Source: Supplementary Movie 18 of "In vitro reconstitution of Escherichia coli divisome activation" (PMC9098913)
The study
The authors put purified E. coli cell division proteins on glass-supported lipid bilayers (no cells) and use fluorescence microscopy to compare wild-type FtsA, a membrane anchor of FtsZ filaments, with the hyperactive mutant FtsA R286W, and to test how FtsZ and the cytoplasmic peptide of FtsN (FtsNcyto) affect them.

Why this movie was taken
To measure lateral mobility and self-interaction of FtsA without exchange with solution. The membrane-binding helix of FtsA is replaced by a His6 tag, which holds it on a bilayer with 1.5% Tris-NTA lipids, together with FtsNcyto-His6; FtsZ is also present. Left, FtsA WT-His6; right, FtsA R286W-His6. Top, Cy5-FtsA (FRET acceptor); bottom, Cy3-FtsA (FRET donor), all in greyscale. After a few frames, Cy5 is photobleached in a rectangular region. Donor brightening there would indicate FRET between neighbouring FtsA molecules; Cy5 return would report FtsA movement. Clock 00:00 to 03:28 (min:s); scale bars 5 µm.

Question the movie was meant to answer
After bleaching, does the Cy5 signal return, does the Cy3 signal change in the same area, and do the two FtsA versions differ?

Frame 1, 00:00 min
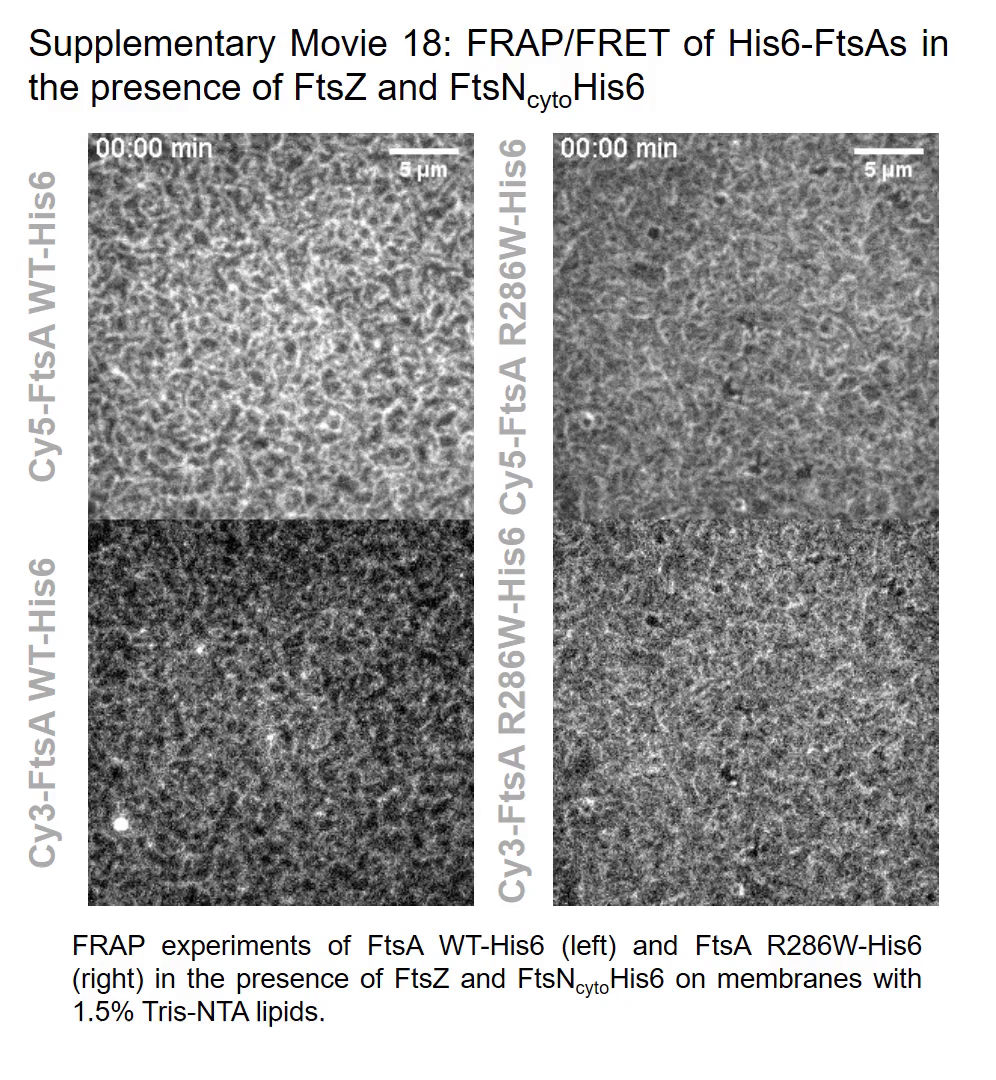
FtsA normally links FtsZ to the inner membrane of *E. coli*: its C-terminal amphipathic helix inserts into the bilayer, while another site grips the tail of FtsZ, whose GTP-driven filaments treadmill. FtsN's cytoplasmic peptide binds FtsA and is thought to activate the divisome by changing how FtsA molecules associate with each other. R286W is thought to mimic part of that activated state.

Here the His6 tag replaces the helix, so FtsA should stay on the membrane and move mainly sideways. Bleaching Cy5 will therefore ask two things: whether unbleached FtsA diffuses in, and whether donor and acceptor FtsA sit within the few nanometres needed for FRET.

Before bleaching, both versions coat the bilayer and are organised into networks, presumably by binding to unlabelled FtsZ filaments. FtsA WT forms a dense, high-contrast mesh around FtsA-poor gaps. R286W is spread more evenly, with fine curved strands and a few small rings over a substantial background, perhaps because more of it is off the filaments, although display scaling could exaggerate this. Cy3-FtsA shows a similar but noisier texture, and several R286W-poor spots coincide in both channels, probably membrane defects. A shared pattern at this resolution does not yet show that FtsA molecules touch.

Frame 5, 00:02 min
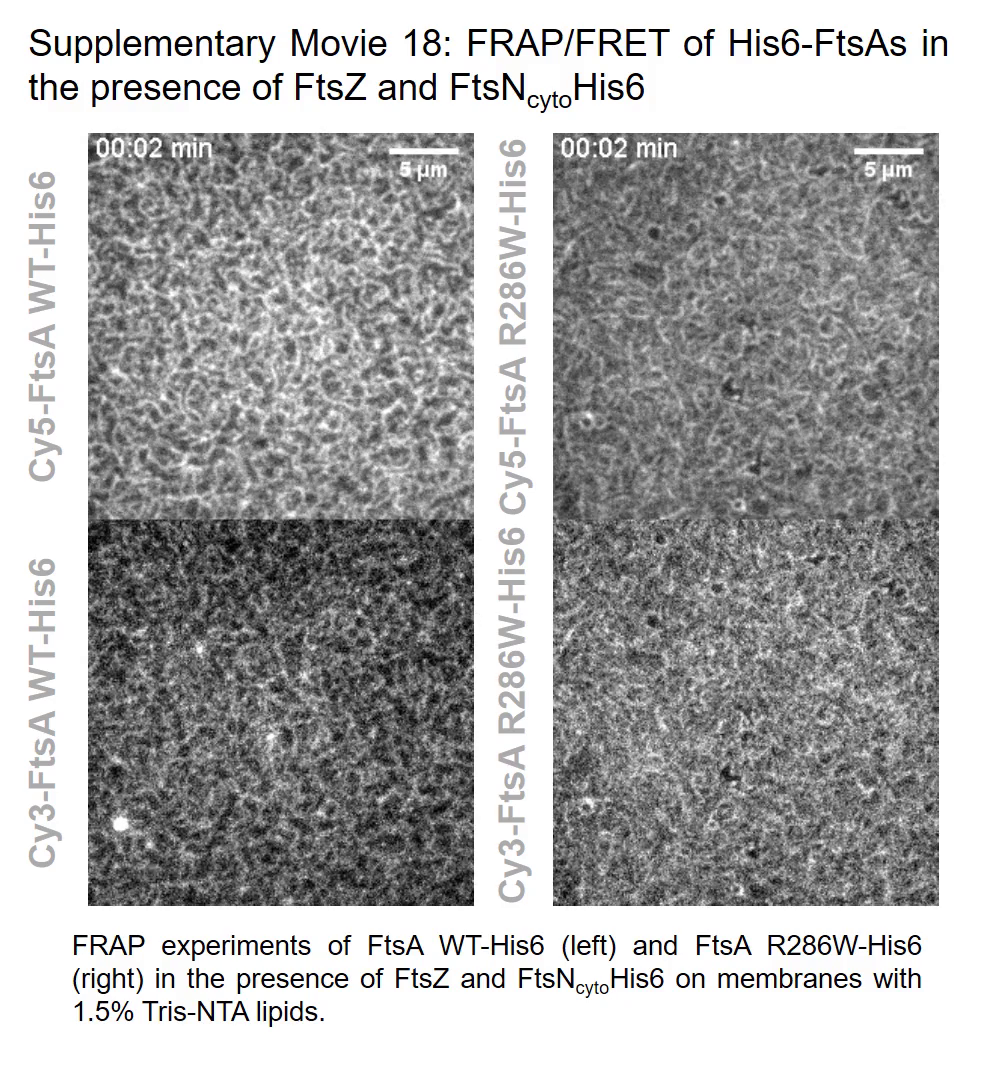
FtsA of both versions is still unbleached and sits in assemblies that hold their layout. No Cy5-depleted rectangle has appeared, so mobility and FRET are not yet read out.

Over these two seconds nearly every strand and gap of the FtsA WT mesh stays where it was, and so do R286W's fine curved strands; the small differences between single images are about what noise would give. FtsZ subunits may still be treadmilling through these filaments, with FtsA changing partners along them, but turnover within a fixed path would leave the pattern unchanged and cannot be seen with FtsZ unlabelled.

Cy3-FtsA already brightens by about 8% across both fields while Cy5 stays level. A rise without acceptor loss is not a sign of changing FRET; it probably comes from the dye or the recording, and it must be kept apart from any later donor rise. R286W's main protein-poor spots and small rings also stay in place.

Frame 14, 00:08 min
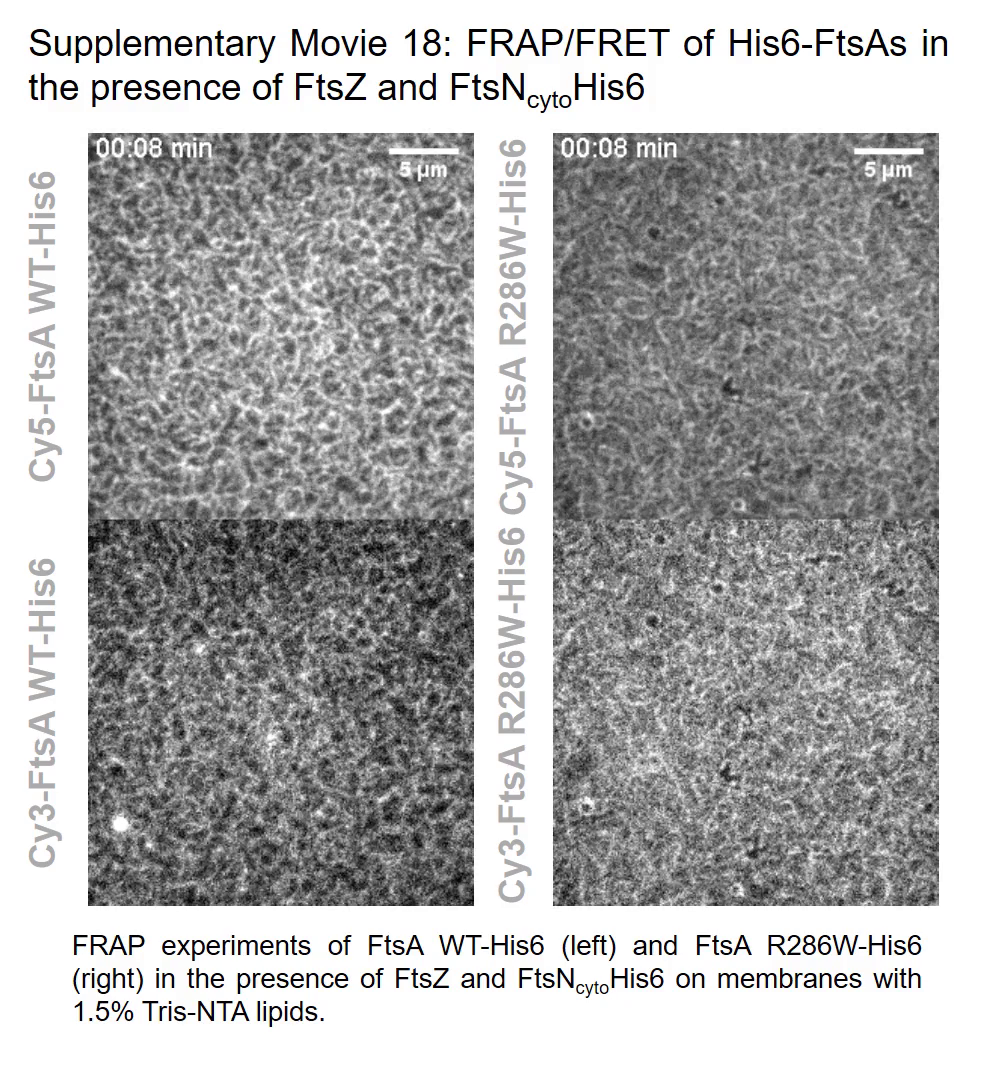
FtsA remains unbleached, in a network that barely remodels: neither version shows a Cy5-depleted rectangle, so mobility and FRET are still unread.

Over these six seconds the same FtsA WT strands outline the same gaps, and R286W's curved strands keep their courses over its substantial background. If FtsZ treadmills here, subunits must be replaced along filaments that keep their paths, perhaps because FtsA and FtsNcyto hold them in a dense, interlinked layer. FtsZ is unlabelled, so that is inferred, and a stable pattern does not tell how fast single FtsA molecules diffuse within it.

Cy3-FtsA keeps climbing across both fields, to about a fifth to a quarter above its starting level, with Cy5 almost unchanged. This rise has no regional pattern and precedes any acceptor loss, so only a further rise tied to the bleached area could report FRET.

R286W's dark spots stay fixed, as expected for membrane defects. The brightest Cy3 spot in the WT field also stays put and has no clear Cy5 counterpart, so it is probably a stuck donor-labelled aggregate or contaminant.

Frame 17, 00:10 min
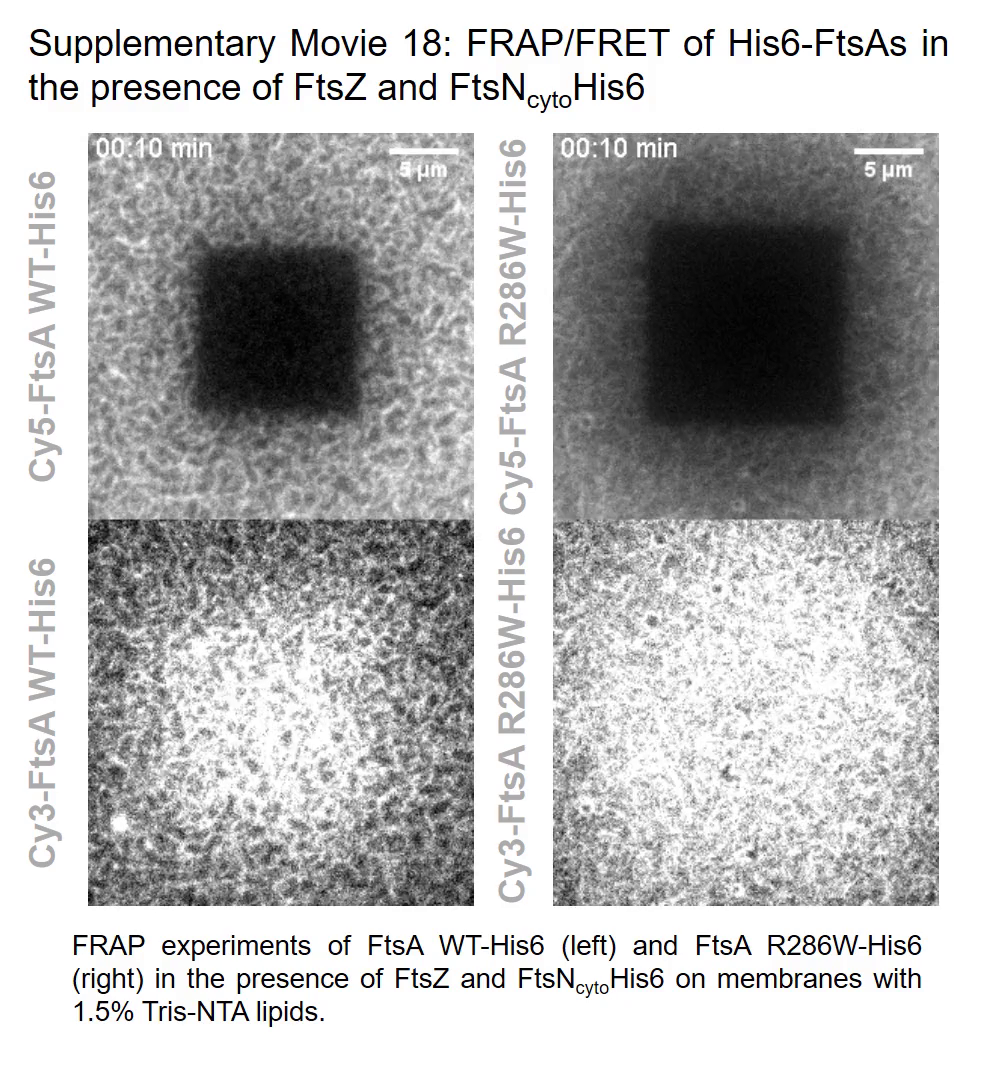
FtsA molecules of both versions now reveal that they sit close to one another: destroying the Cy5 acceptor makes Cy3-FtsA brighten strongly over the same part of the membrane. A donor that can no longer pass its energy to Cy5 emits it itself, so this is the signature of FRET, with neighbours a few nanometres apart. The jump, to about twice the previous level in WT and 1.8 times in R286W, far exceeds the earlier field-wide climb. FtsZ or FtsNcyto could hold the molecules close, and crowding could contribute, so direct contact is likely but not proven.

Bleaching removes dye signal, not protein: the WT mesh is still visible in Cy3 within the Cy5-depleted area, on the same strands as before. Cy5 in the middle of both areas drops to about 7% of its earlier level relative to the distant membrane. Dimmed Cy5 and raised Cy3 extend several micrometres beyond the rectangle, most likely because stray bleaching light also destroyed acceptors around it. The donor rise is rounder and softer-edged than the Cy5 square.

R286W's donor rise looks broader, but its bleached area is larger and the display saturates, so the versions cannot be ranked.

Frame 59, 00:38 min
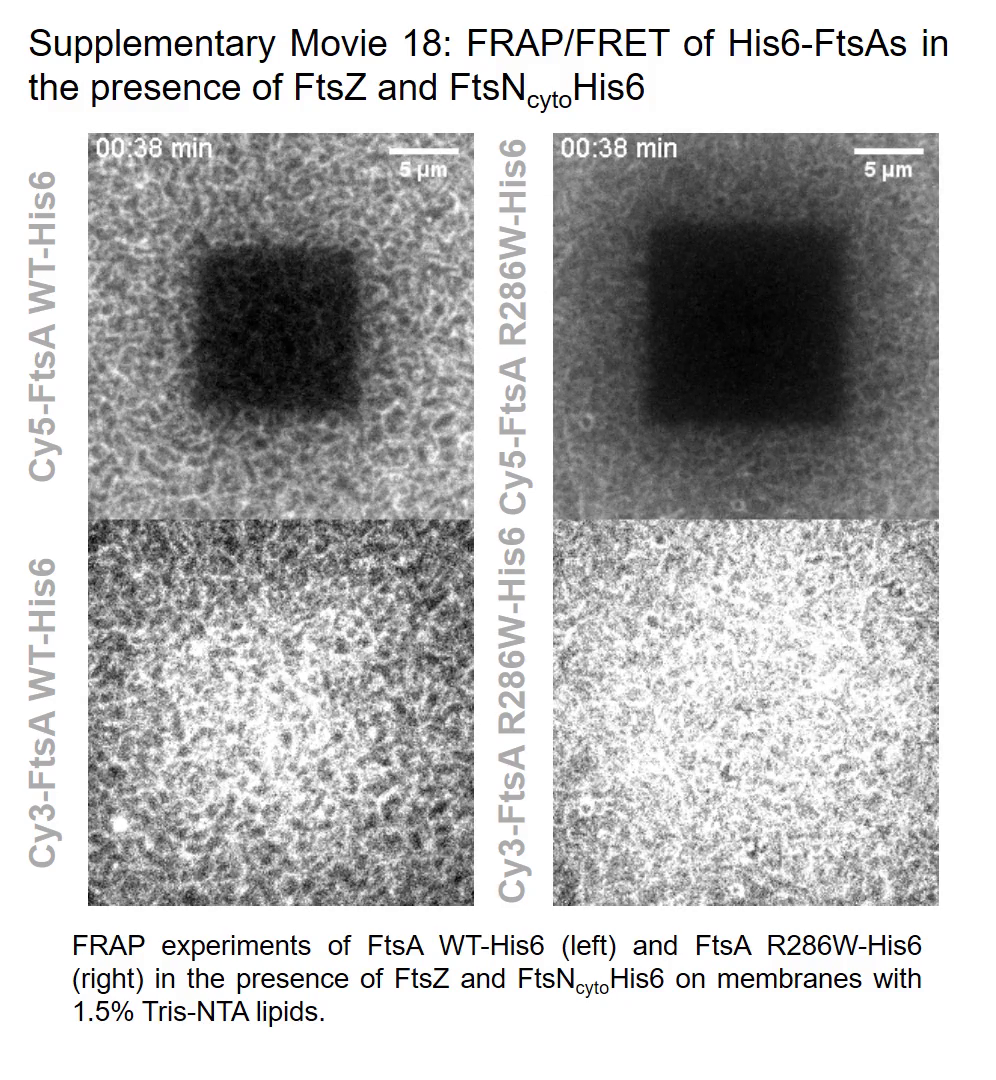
Both FtsA versions move sideways only slowly. After 28 s the Cy5-depleted areas, more than 10 µm across, are still dark with borders as sharp as at the start. A freely diffusing His6-tagged protein on NTA lipids in a free-standing membrane moves at about 2–4 µm²/s (PMC4625048); even a severalfold slower one on a supported bilayer would have blurred those borders over several micrometres. FtsA is probably held by FtsZ filaments and by other FtsA molecules, and perhaps by multivalent lipid attachment.

A little Cy5-FtsA does return, faster at first: WT goes from about 7% to 10% of its prebleach level and R286W from 7% to 9%. In WT it shows as a faint mesh on the very strands that were there before bleaching, while R286W stays almost featureless. The signal rises in the middle as well as near the edges, so it does not come from lateral spread alone; exchange with solution or reversible Cy5 darkening could contribute.

The donor's excess over its surroundings is already shrinking, because Cy3 fades over the bleached area while it still rises slightly farther away. The WT mesh outside keeps its layout.

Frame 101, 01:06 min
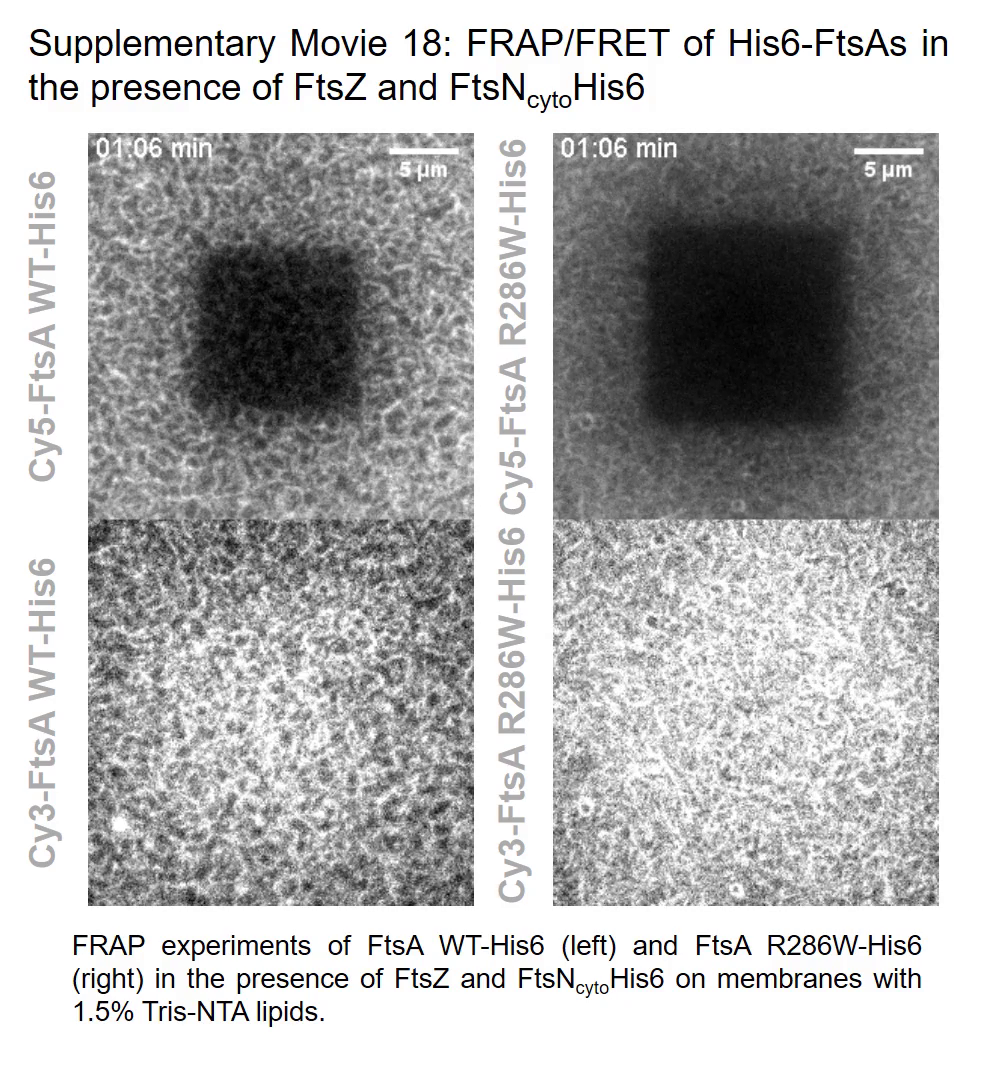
FtsA of both versions remains trapped close to where it was bleached. Almost a minute after bleaching, bleached and bright Cy5-FtsA have barely mixed: the areas stay dark, with borders still blurred over only about a micrometre or two, little more than the bleach itself produced. That points to effective diffusion below a hundredth of a µm²/s. WT's border looks more ragged because its coarse mesh crosses the edge, not because it moves faster.

Cy5-FtsA nevertheless keeps trickling back, to about 12% of the prebleach level in WT and 11% in R286W. WT's mesh strengthens a little on its old strands. The gain includes the centre of the area, which such slow lateral movement could not have reached, so slow exchange with solution is a reasonable guess, with dye reactivation as the alternative.

Cy3-FtsA fades faster over the bleached area than around it in both versions. Donors freed from their acceptors absorb and emit for longer and should bleach sooner than quenched ones, so donor bleaching is more likely than renewed FRET. Strands of both networks, and R286W's rings and membrane defects, persist.

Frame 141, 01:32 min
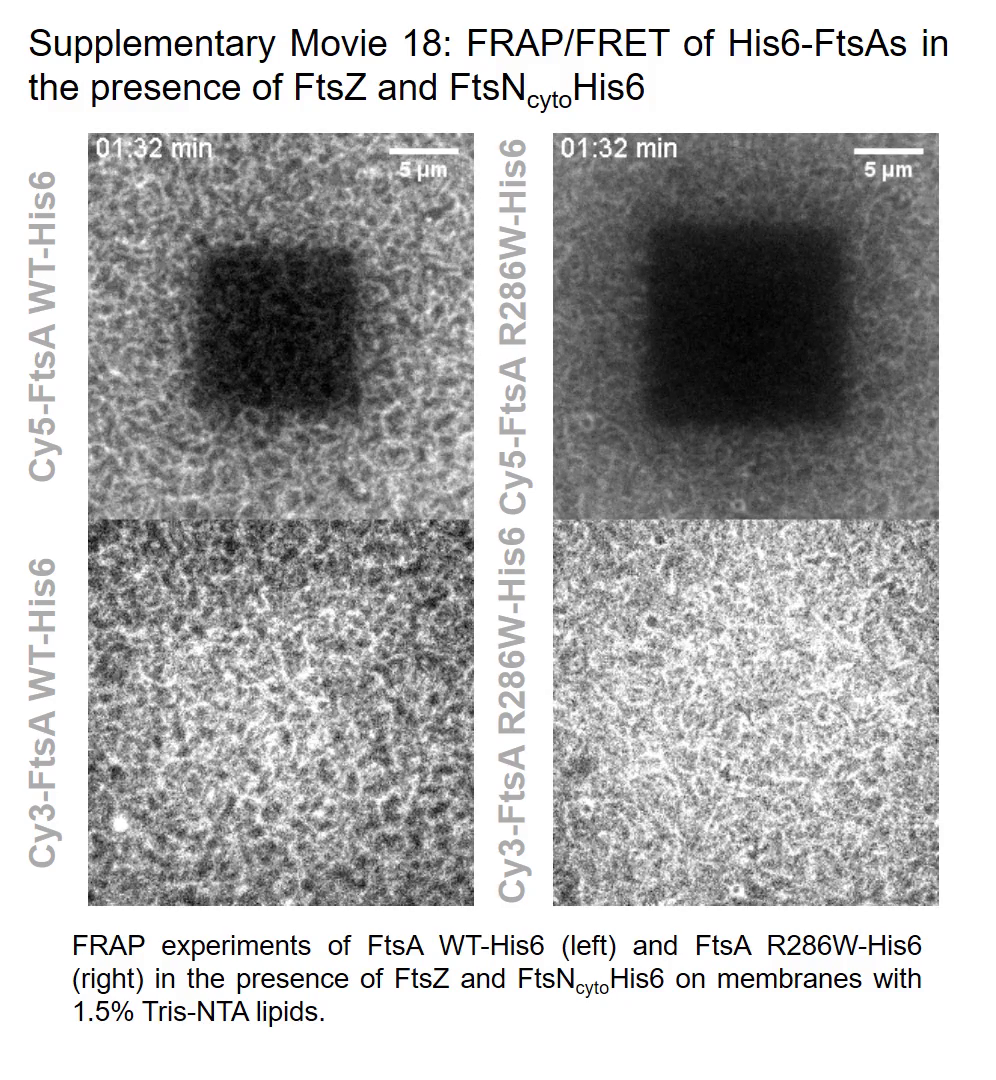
FtsA of both versions is still held close to where it was bleached. At about 80 s after bleaching the Cy5-depleted areas have not shrunk, and their borders have hardly softened. Inside, FtsA WT's mesh goes on brightening slowly, to about 13–14% of its prebleach level, on the same strands as before bleaching. R286W gains less, to about 11%, and looks nearly featureless because its strands stand out less from the background. WT's slightly larger return is spread over the whole area, so it does not show faster lateral diffusion.

Cy3-FtsA fades further, now also in the surroundings, but faster over the bleached area. Its local excess is therefore almost gone while Cy5 there is still mostly missing, which favours donor bleaching over renewed FRET.

The assemblies themselves are close to static. R286W's small rings outside the bleached area keep their rims and dark centres throughout, and its longer curved strands keep their paths. FtsZ–FtsA filaments in these rings must be either stable or renewed in place.

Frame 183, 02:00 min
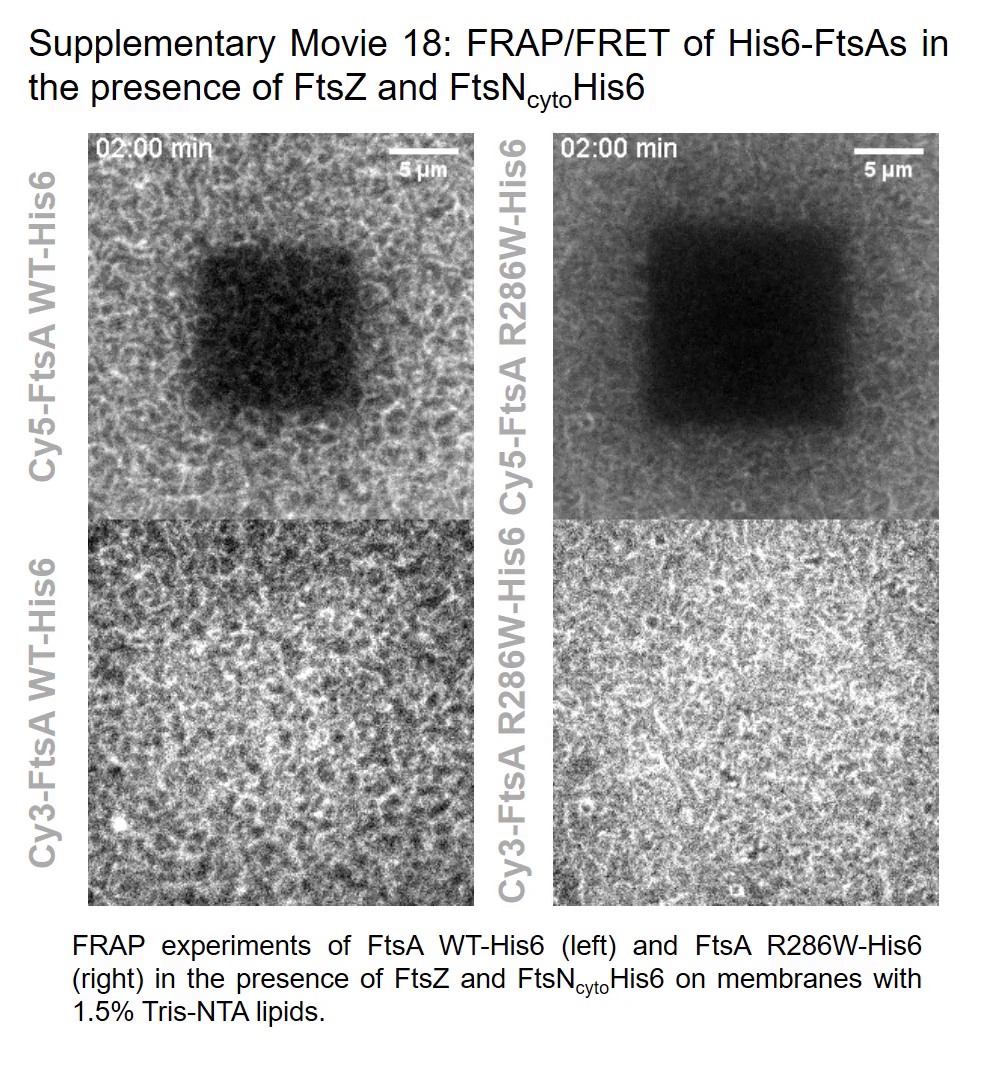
FtsA of both versions stays confined for almost two minutes after bleaching. The Cy5-depleted areas keep their size, so no large freely diffusing fraction exists to refill them. Cy5-FtsA returns slowly all the same: WT's internal mesh reaches about 15% of its prebleach level, still gaining about 3% per minute, and R286W reaches about 12% at a lower rate. Because the centre gains too, this slow return probably reflects FtsA arriving from solution onto a fixed scaffold, though slow recovery of darkened dye would look alike.

Cy3-FtsA over the bleached area has now lost its excess, standing no higher above its surroundings than before bleaching. Full FRET recovery would give the same picture, but most acceptors there are still missing, so faster bleaching of the unquenched donors is the better explanation.

R286W's strands hold their courses. A long, nearly straight strand near the side of the field is easier to see in Cy3 as saturation eases, but it lies on a path already present earlier, so it is not a newly aligned bundle. Rings and membrane defects also stay in place.

